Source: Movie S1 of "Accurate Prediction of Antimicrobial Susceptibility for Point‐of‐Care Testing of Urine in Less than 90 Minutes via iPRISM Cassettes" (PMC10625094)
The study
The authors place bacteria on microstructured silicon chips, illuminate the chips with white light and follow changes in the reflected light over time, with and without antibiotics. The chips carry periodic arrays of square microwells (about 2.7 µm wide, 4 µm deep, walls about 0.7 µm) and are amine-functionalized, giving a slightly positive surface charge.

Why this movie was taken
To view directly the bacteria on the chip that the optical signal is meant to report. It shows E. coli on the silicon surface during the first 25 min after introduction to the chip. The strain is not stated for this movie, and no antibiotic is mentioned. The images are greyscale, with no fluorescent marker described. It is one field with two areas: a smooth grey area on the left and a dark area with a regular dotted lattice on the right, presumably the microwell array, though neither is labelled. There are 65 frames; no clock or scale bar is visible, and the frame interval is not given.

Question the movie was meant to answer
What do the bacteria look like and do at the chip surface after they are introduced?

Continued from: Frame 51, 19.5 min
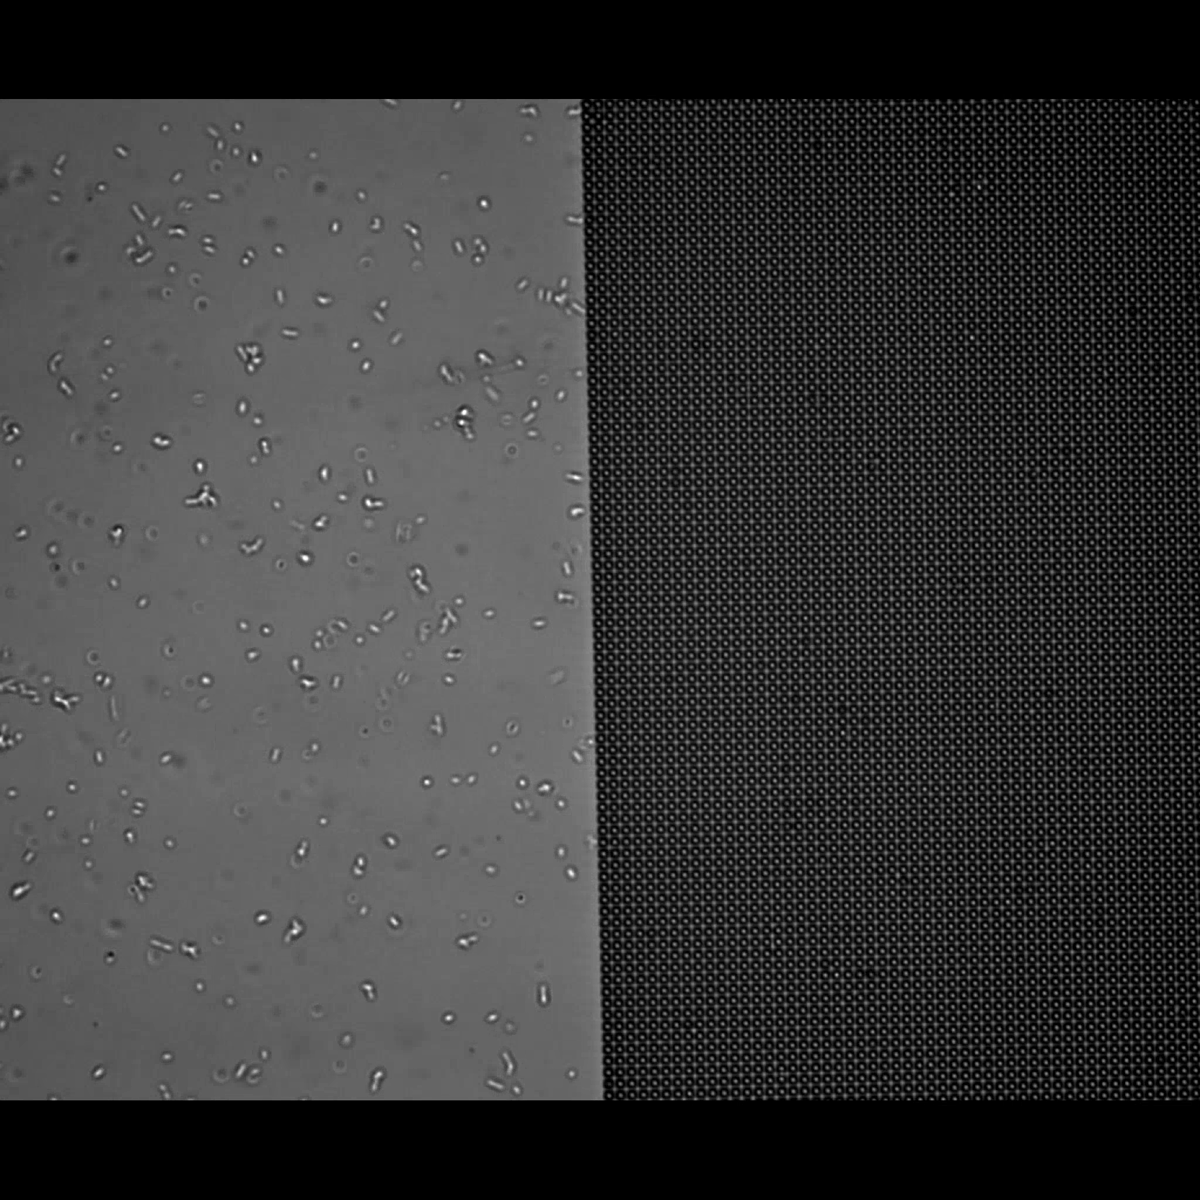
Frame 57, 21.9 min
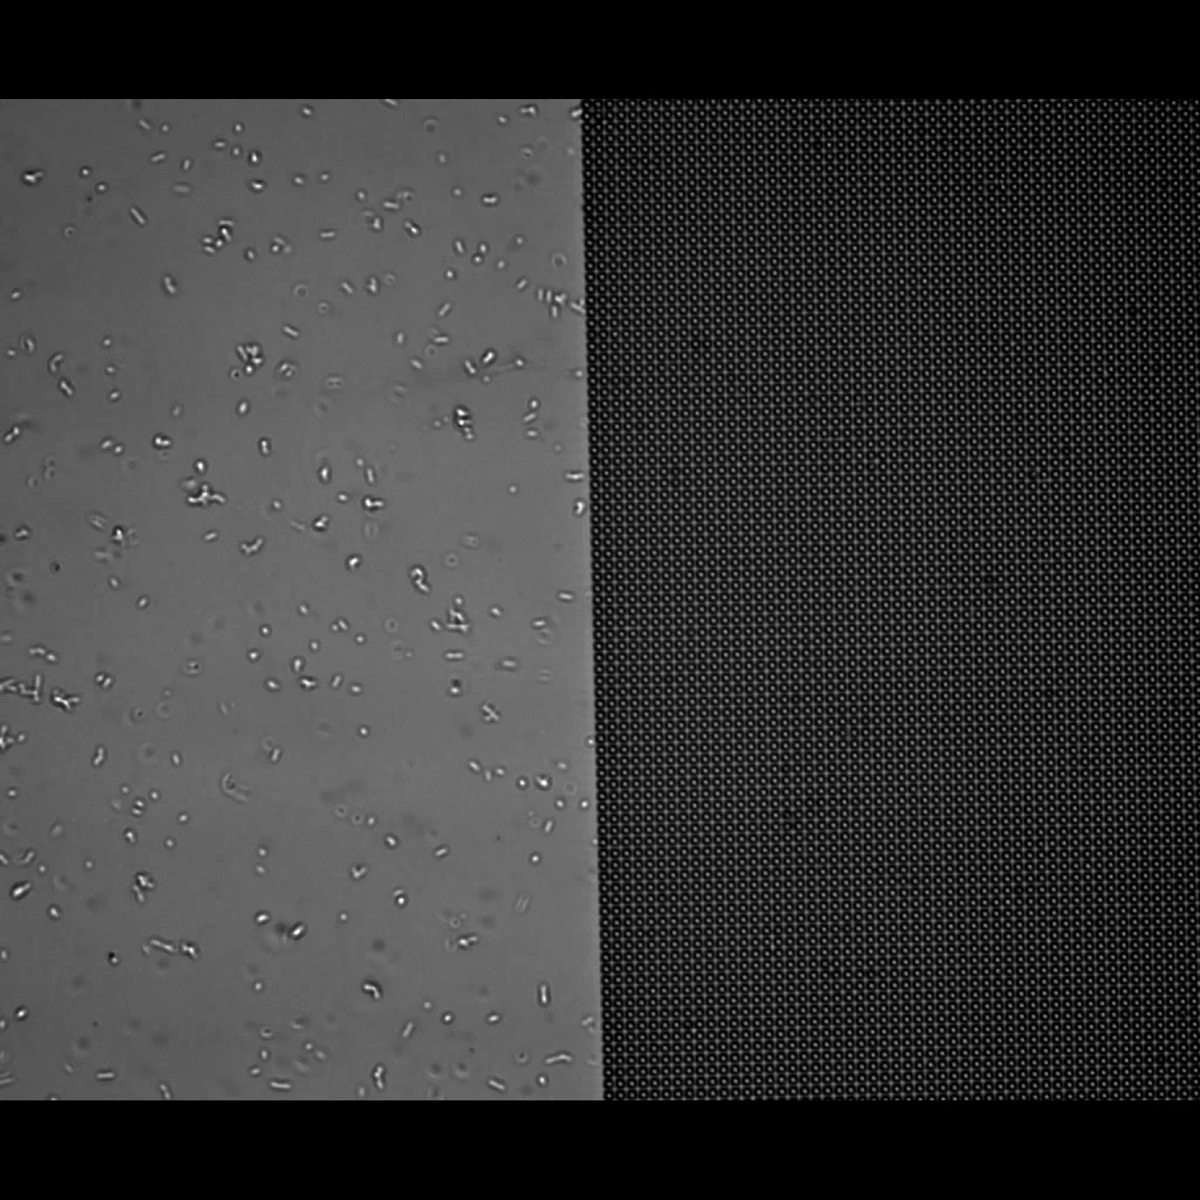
A long cell from the liquid is captured step by step at the left edge. The long, faint cell comes into focus at 19.9 min with its end against a fixed pair. It lies flat beside the neighbouring clump at 20.3 min, stands on it at 20.7 min, spans clump and chain at 21.5 min and stands against the chain at 21.9 min. Groups of held cells, or sticky chip around them, may thus slow a wandering cell.

Between 21.5 and 21.9 min the weakly held cells also turn over abruptly: about 44% of sharp cells leave their positions, against 28% in a usual sample. Most of the upper-left group vanishes apart from one slanted rod, and a compact cluster appears several cell lengths away, around an already fixed pair. The larger clumps, central stacked pair and core of the left-edge chain stay put. Steps near 3.5 and 12.1 min were similar, and a liquid disturbance is again plausible, although a longer gap between exposures would look the same.

The long-held cluster left of centre keeps its flat rod; its opposite arm flattens by 20.7 min. Despite the turnover, in-focus cells have become more numerous since 19.5 min.

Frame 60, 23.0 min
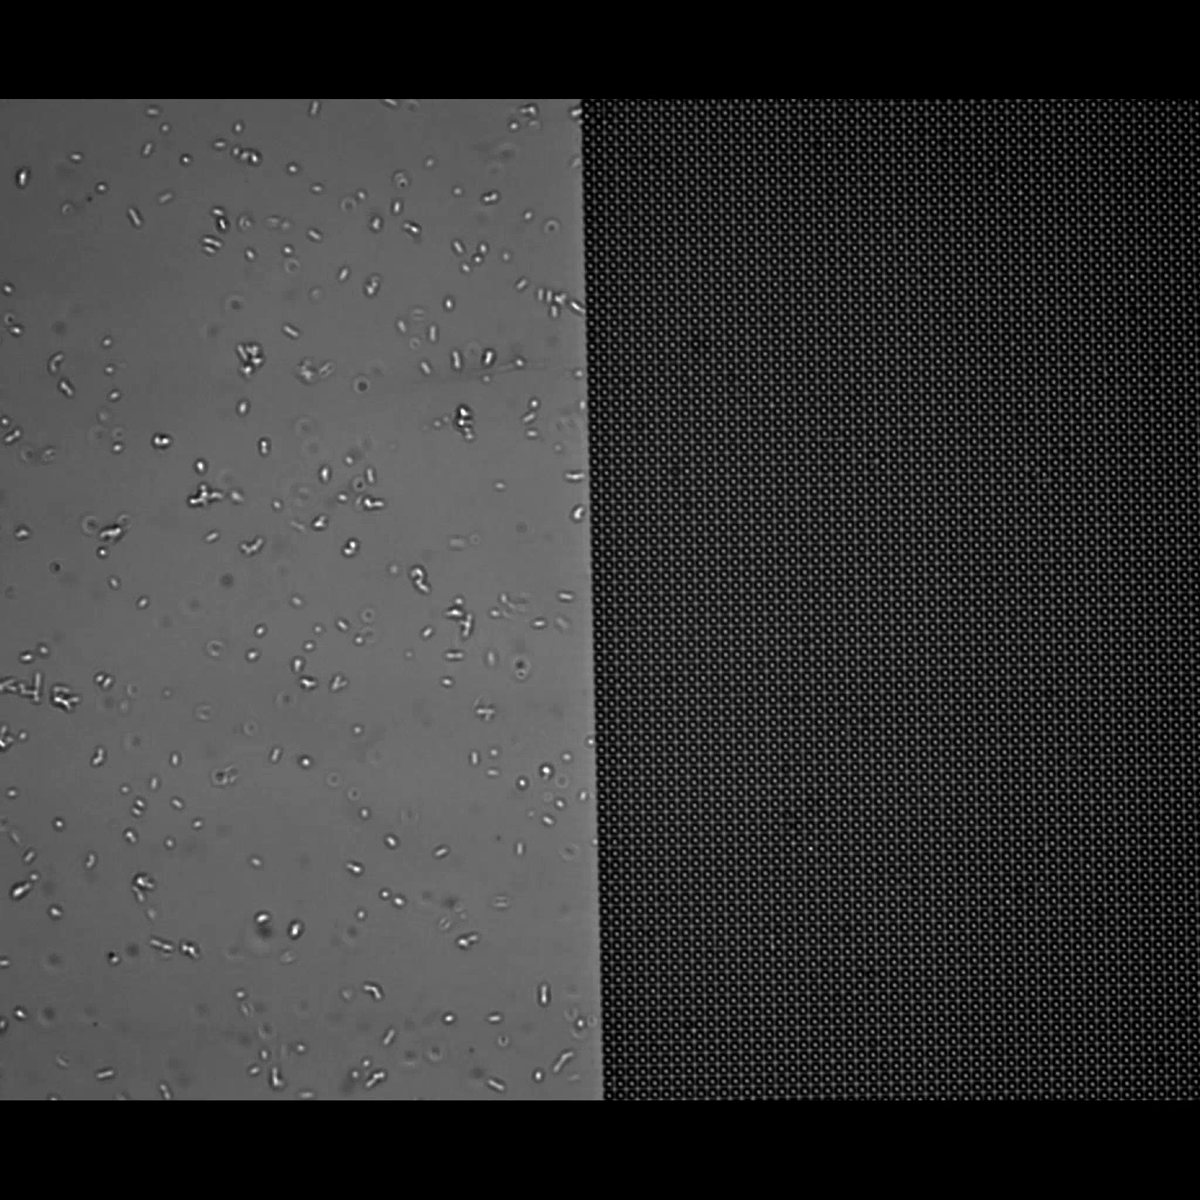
The abrupt turnover of the last interval does not continue: cells return to gradual pivoting and one-at-a-time exchange, so adhesion was not lost lastingly. Suspended cells shift together about 4 µm away from the array by 22.3 min, as they did after the pulse near 12.1 min, which favours a brief movement of the liquid as the cause. The upright rod beside the left-edge chain keeps its place through 23.0 min, so it now looks attached.

Even cells inside a persistent clump can remain free to turn. In the clump right of centre, a flat rod at the base slants by 22.3 min, steepens at 22.7 min and stands nearly upright by 23.0 min without leaving, as expected if only one pole is held. Left of that clump, a slanted rod gains a neighbour by 22.3 min; the two lie side by side, then splay into a V, so they touch without locking together. The compact upper-left cluster loosens into a rod and a parallel pair. Lower down, a defocused, curved group flattens and then compacts near one site, probably hovering or loosely tethered. The number of in-focus cells continues to edge up.

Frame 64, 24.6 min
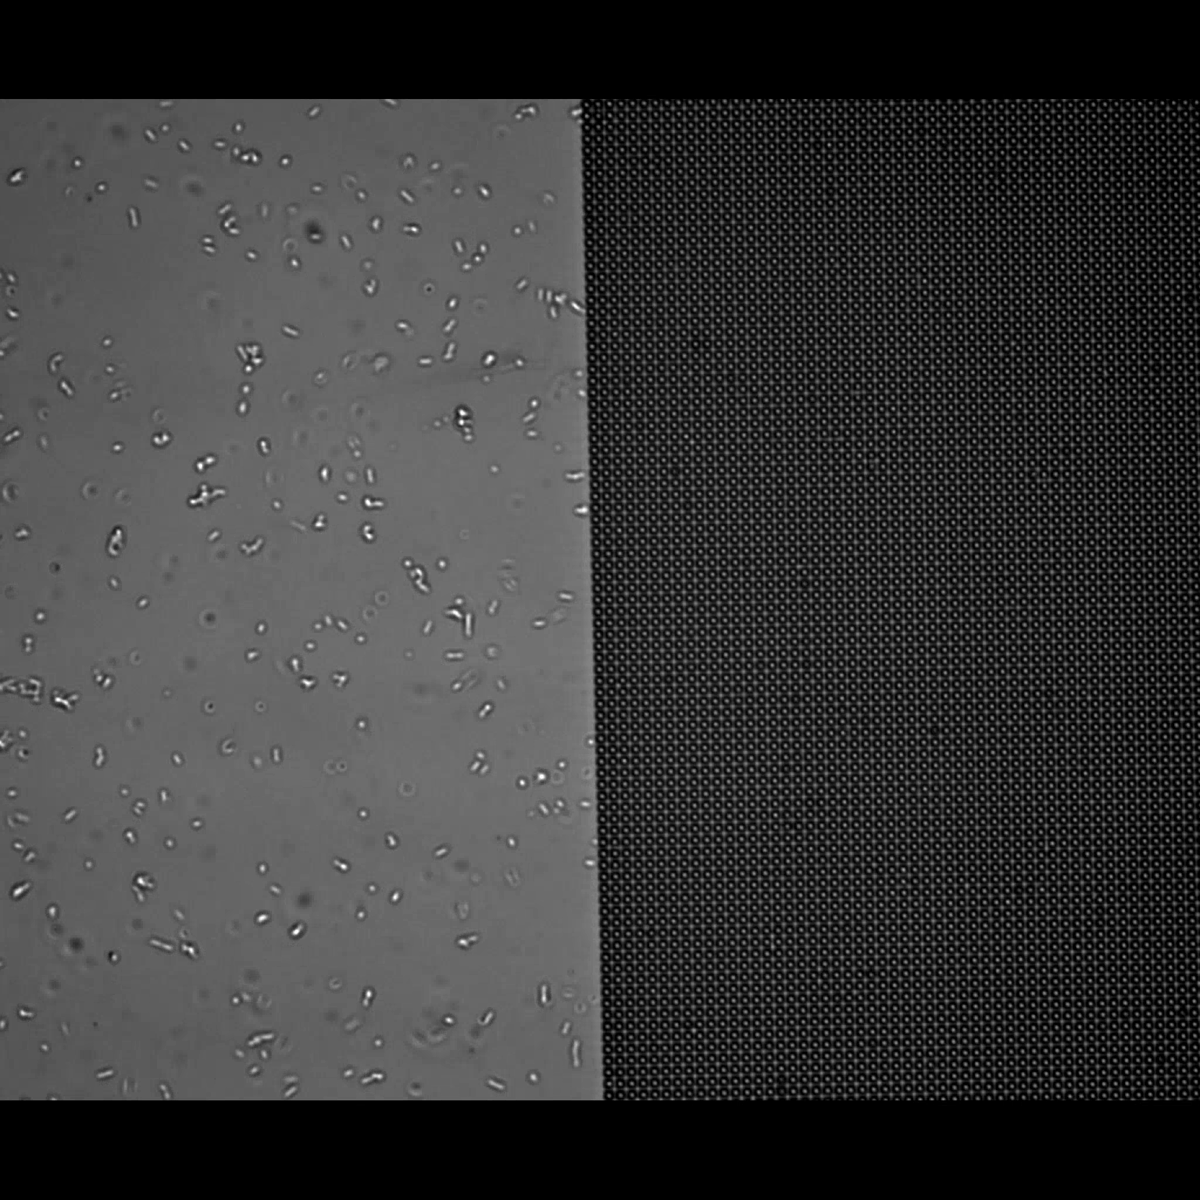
Capture is still an exchange between chip and liquid near the end of the recording, but the exchange has left a net gain. The smooth area holds roughly 40% more in-focus cells than in the first minutes, and sites occupied continuously for about 3 min have risen by a similar fraction. Landing probably supplies most of this. Growth contributes too: several fixed, flat-lying rods are about 15-30% longer than at the start, while compact cells, probably standing on end, keep the same width.

The central stacked pair, the three-cell group in the upper middle and several lower clumps keep their places. The upright rod beside the left-edge chain stays until 24.2 min, and the chain then closes into a box-like arrangement, so its members are held but can still shift. The rod in the clump right of centre, which looks like an end-to-end pair, stays nearly upright and only wobbles. The slanted cluster left of centre turns upright by 24.2 min as a rod that came alongside at 23.4 min links to its lower end. A bent pair in the lower area turns upright by 23.4 min. A defocused cluster in the lower middle breaks up by 24.2 min, consistent with weak cohesion above the surface.

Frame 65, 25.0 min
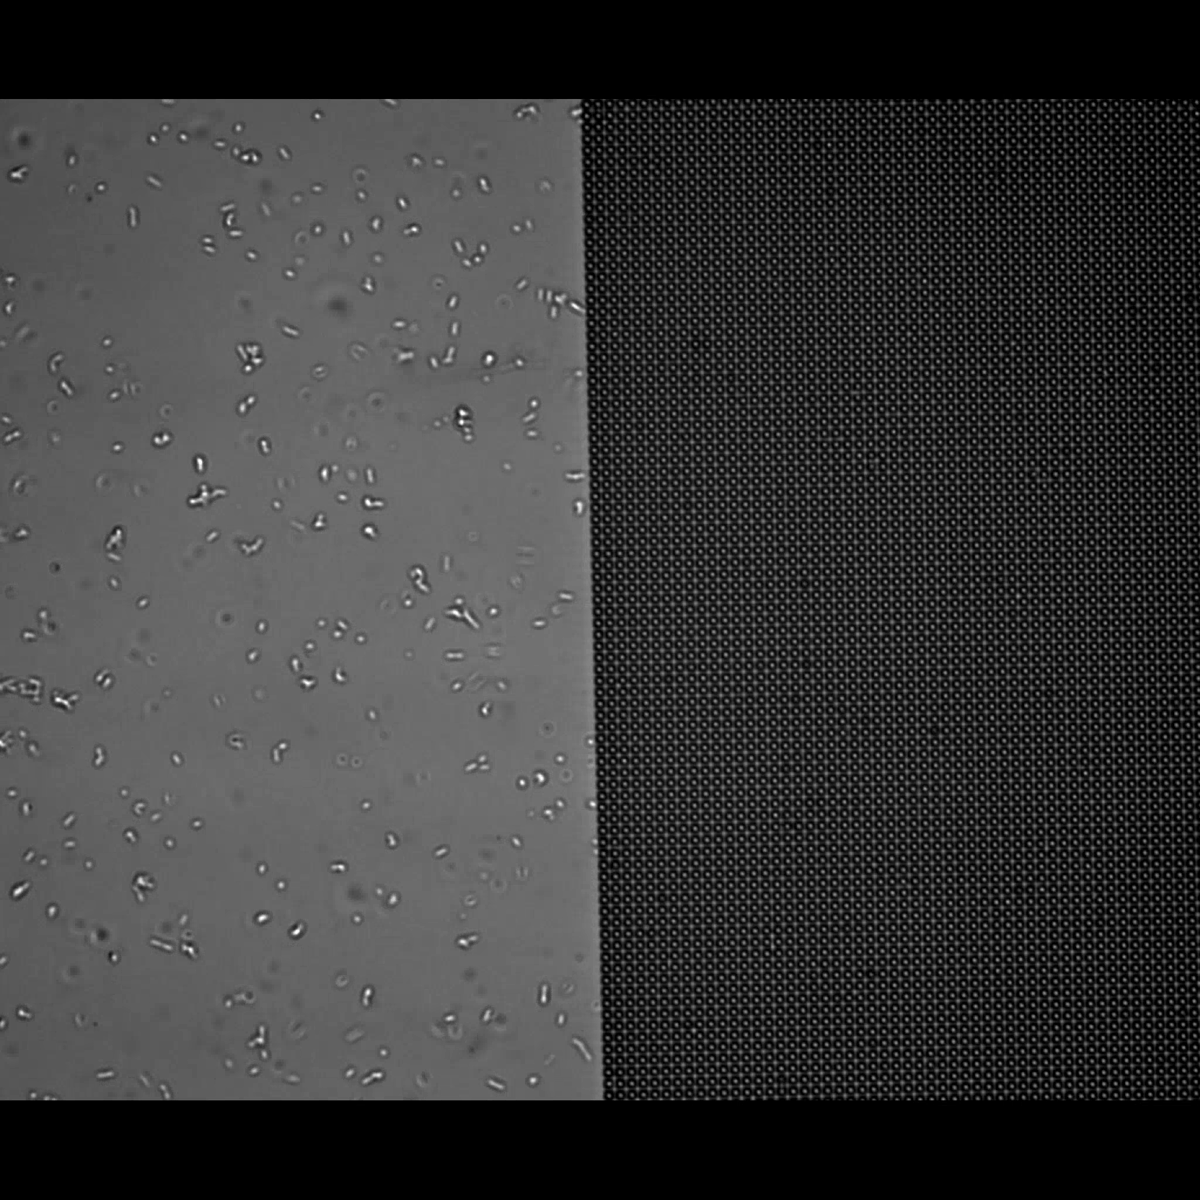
The recording ends with attachment still dynamic: held cells keep turning on small contacts while the durable fraction stays put. The rod in the clump right of centre, upright at 24.6 min, leans to one side by 25.0 min with its upper end still against the clump. A swing without departure fits thermal rotation about a small contact better than gradual release. A slanted rod above the long-held cluster left of centre turns upright, and one in the lower area goes from slanted to flat, each near its site.

Contacts also keep forming. An upright rod in the lower middle now has a compact cell at its upper end; a blurred cell beside it at 24.6 min is gone, so that cell may have settled there, though another arrival is possible. The box-like left-edge group and central stacked pair hold. Many cells still change place between these two frames, so the smooth surface retains some cells firmly and many only loosely while its population has slowly grown.

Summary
E. coli exchanges between the liquid and the chip surface: negatively charged cells probably meet the amine coating first through small, weak contacts, and only some become firmly held. Well over a hundred cells were already on the smooth area at 0.0 min. By 0.8 min a durable fraction stood apart from mobile cells, and several rods and small groups kept their sites to 25.0 min. Others pivoted, tipped up or left. Suspended cells at first drifted toward the array at about 0.1 µm/s, like passive cells in a weak current. At 3.5, 12.1 and 21.9 min the loosely held cells turned over in a single step while the durable groups stayed; at 12.1 min streaked suspended cells point to a pulse of flow. Some landings lasted only minutes (15.2 to 17.6 min), while a rod joined a cluster by 18.4 min and a long cell reached the left-edge chain by 21.9 min. Exchange was large, but arrivals won slowly: in-focus cells rose by roughly 40%, mostly before 9 min and from about 17 to 22 min. Fixed, flat-lying rods also lengthened by about 15-30%.

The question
The movie answers it for the smooth surface. E. coli appears there as single short rods, end-to-end pairs and small clumps, with blurred cells above. Some stay attached for the whole recording (compare 0.0, 10.9 and 25.0 min), many pivot near fixed sites (10.2, 16.0–17.2 and 22.3–23.0 min), and others land or leave (15.2 and 18.0 min). The attached population grows by net capture and slow elongation. No clear division or sustained swimming is evident, but fast swimmers could be missed at this sampling. In the array, single lattice sites brighten or darken, mostly for one sample and sometimes longer, as cells passing over or moving in wells might make them do. No cell body can be recognised there, so this movie does not prove entry; electron microscopy of similar chips in a later study found bacteria trapped in the microstructure (PMC13087939).

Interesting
1. *Adhesion sorted by flow.* Three abrupt steps moved about 45-50% of the sharp cells, against roughly 30% in a usual sample, yet left the durable groups in place. Suspended cells were streaked at 12.1 min and shifted about 4 µm together just after the second and third steps. I am fairly sure of flow at 12.1 min, less at 3.5 and 21.9 min, where a longer gap between exposures would look similar. Time-stamped imaging under controlled shear, with and without amine, would measure how firmly each class of cell is held.

2. *Long-held groups gain members.* The left-edge group and the long-held cluster left of centre are larger at 25.0 than at 0.0 min. Total occupancy also rises, so this alone does not show preference. Attached cells may help retain newcomers, or the chip may have sticky patches. Confidence is moderate; comparing landings and residence times with random positions, then reseeding the same chip after washing, would test this.

3. *Attached rods elongate.* Several fixed rods lengthen steadily over 25 min, one from about 3.2 to 3.8 µm, while compact cells keep the same apparent size, which argues against a focus effect. The rate would double length in very roughly one to two hours, slow for E. coli in warm rich medium; lag, cool or poor medium, or surface stress could explain it. Confidence is moderate at this resolution; measuring elongation in known medium and temperature on amine-coated and bare silicon would test it.

